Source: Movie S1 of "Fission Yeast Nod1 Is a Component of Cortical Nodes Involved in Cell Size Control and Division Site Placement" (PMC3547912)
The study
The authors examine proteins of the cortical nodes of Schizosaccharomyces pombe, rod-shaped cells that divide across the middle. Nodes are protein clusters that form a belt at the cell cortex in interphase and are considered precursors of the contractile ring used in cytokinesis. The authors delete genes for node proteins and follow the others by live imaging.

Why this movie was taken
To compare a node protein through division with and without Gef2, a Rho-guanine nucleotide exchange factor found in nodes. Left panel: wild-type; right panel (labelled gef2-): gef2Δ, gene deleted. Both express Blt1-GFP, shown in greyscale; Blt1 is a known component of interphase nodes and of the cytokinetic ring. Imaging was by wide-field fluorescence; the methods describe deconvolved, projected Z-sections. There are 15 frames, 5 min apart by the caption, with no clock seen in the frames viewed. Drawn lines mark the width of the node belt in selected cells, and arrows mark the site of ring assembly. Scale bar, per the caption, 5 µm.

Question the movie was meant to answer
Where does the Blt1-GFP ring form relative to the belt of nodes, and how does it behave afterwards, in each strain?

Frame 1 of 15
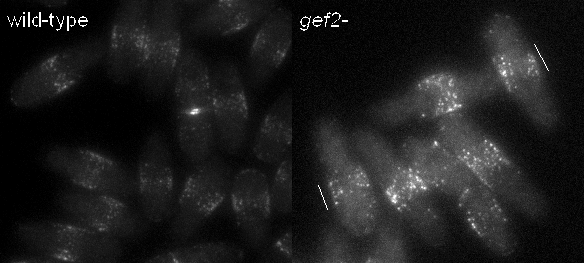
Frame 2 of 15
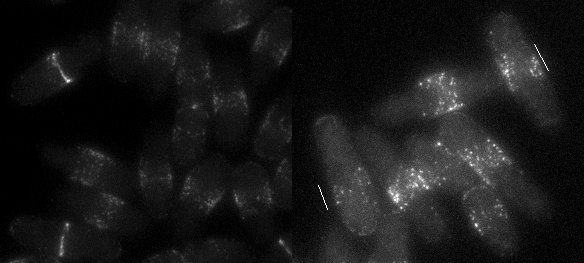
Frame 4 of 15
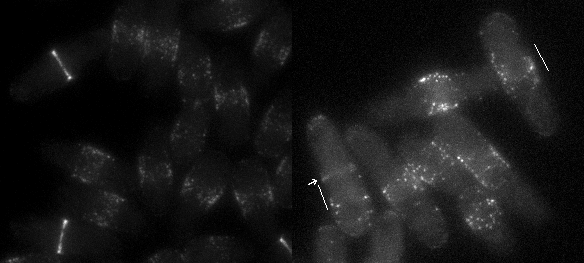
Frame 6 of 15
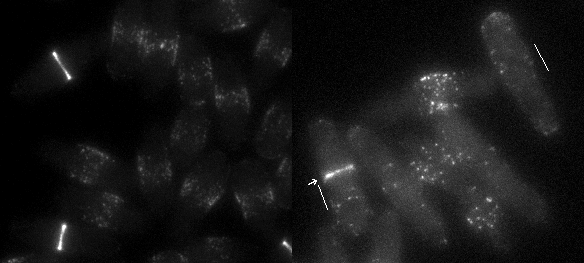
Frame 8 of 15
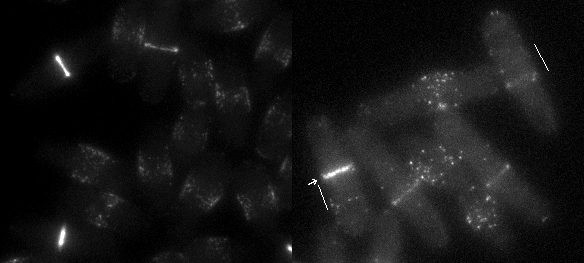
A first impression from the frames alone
Blt1 ring fills up outside a belt whose nodes stay behind. In the frames, a faint Blt1 line appears beyond the belt margin at frame 4 and is a strong band by frames 6-7. Some puncta remain in the belt, and no row of nodes is seen crossing the gap. In wild-type, the belt itself collapses into the line. From other work, Blt1-bearing nodes are expected to be pulled into the ring. Inference: without Gef2, belt Blt1 nodes can be disconnected from the structure that becomes the ring, so the ring may be placed by something other than the Blt1 belt and recruit Blt1 from a soluble pool.

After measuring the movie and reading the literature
Belt protein fades before mutant's ring fills
In fission yeast lacking Gef2, the protein Blt1 mostly leaves its cortical belt before it appears in the division ring (4 of 5 cells clearly), and in one cell some belt spots stay behind beside the ring; the source paper already describes the loss and late return.

Fission yeast mark their middle with a belt of protein nodes that normally condenses into the contractile ring. The first reader saw, in one marked gef2Δ cell, a Blt1 ring fill up beyond the belt while nodes stayed behind, and inferred that the ring is placed by something else and takes Blt1 from a soluble pool. The decisive tests, fast imaging with myosin or Mid1 and photoconversion, cannot be run on this movie.

The event in the marked cell is real. A faint line appears at frame 4 and its signal rises about sixfold by frame 8, while puncta persist mostly 24-47 pixels away. Two corrections are needed. The ring lies at the margin of the drawn belt, not clearly outside it. And near the ring punctate signal falls by about 90% between frames 1 and 5; only a distal cluster remains. Such a clear residue is seen in 1 of 5 dividing mutant cells.

The more general event is loss before loading. In 4 of 5 mutant cells, 66-82% of punctate Blt1 is gone before the line appears, against 0-28% in 5 wild-type cells. The fifth, the marked cell, loses 54%, but at a frame where focus alone can cost a neighbour about 38%, so it does not count. The loss is large, not complete.

One measurement went against the authors' and the reader's picture. Ring position within the belt ranged from 0.15 to 0.75 of the half-width in the mutant and 0.00 to 0.67 in wild type. One mutant ring lies well inside its belt. This test lacked drift correction, so it does not refute an edge bias, but this movie alone does not establish one.

My reading, for these cells, is that Blt1 leaves most nodes and later loads onto a ring placed by other proteins. Loss and delay are seen; the source of ring Blt1 and the placing factor are untested. Transport of ring-proximal nodes between frames is less likely but not excluded.

The source paper already reports this: Blt1 is expelled as Rlc1 arrives, goes to the tips and returns last, and the caption places the gef2Δ ring at the belt edge. Figure S2 shows puncta left in the old belt of a nod1Δ cell, and Figure S3A weak Blt1 in an early gef2Δ ring. A later study found no effect of gef2Δ on Blt1 recruitment, a disagreement to note; another suggests that some Blt1 nodes may be left behind in wild type.

Conclusion: a sound sighting, described too strongly and already explained in print. What is left, uneven retention by distal nodes, rests on one cell.

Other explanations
(a) Ring-proximal Blt1 nodes are pulled into the ring and only distal ones stranded, about 15%. For: in M1 the proximal 6-26 px clears while 26-36 px stays; M3's ring lies within its belt. Against: M2-M5 lose 66-82% of total punctate signal, ring zone included, before the line is visible, which transport alone would not do. Deciding test, seconds-scale imaging or photoconversion, cannot be run here.

(b) Residual puncta belong to an overlapping cell, under 5% for M1: they lie inside its outline and recur on its edge in mid-plane frames 10-12. Overlap does explain puncta near M3, from an adjacent undivided cell.

(c) Focus makes the trough: possible for M1. M5 shows that focus can cost about 38% (9007 to 5556); M2-M5 exceed this, and at f6 M5 keeps 8492 while M2-M4 are at their lows.

(d) Bleaching: rejected as sole cause; M5's belt is near maximum at f6, and ring signal rises as puncta fall.

(e) Re-formed interphase nodes: possible for f13-15, unlikely for f4-9.

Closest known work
Nearest: PMC3547912 (source, opened): same strain and event, with the myosin marker. Left over: only the uneven retention of distal puncta in gef2Δ, seen in 1 of 5 cells here, and comparable puncta are already visible in its Fig S2 for nod1Δ.

PMC6446504 (Kwon 2019, opened by passages): Blt1-mEGFP in gef2Δ at 6 min intervals; reports no significant effect at nodes, ring or division site. Disagrees with the release seen here. Its figure was not viewed.

PMC9467510 (2022, opened by passages): suggests that, in wild type, the roughly 25% of nodes with Blt1 but lacking Cdr2 may be left behind when the ring forms. Similar idea, different genotype, not a direct observation.

Ye 2012, Zhu 2013, Guzman-Vendrell 2013 and Goss 2014 were met only as citations and not opened.

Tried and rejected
Mass balance between belt, cytoplasm and ring: rejected, because black level is clipped, rings saturate, focus shifts and bleaching is uncorrected. Edge position as a mutant-specific measurement: not supported by a check (0.15-0.75 in mutant, 0.00-0.67 in wild type). Ring at the geometric cell centre with the belt off-centre: not consistent (M1 ring 62 against middle about 67; M2 73 against 66; M3 86 against about 73; M4 and M5 tips not measurable). My first statement that the trough was near-complete and in 5 of 5 cells was narrowed after a check. Spot counts near bright rings were ignored as spurious. Literature searches found no dedicated report of Blt1 nodes stranded in gef2Δ.

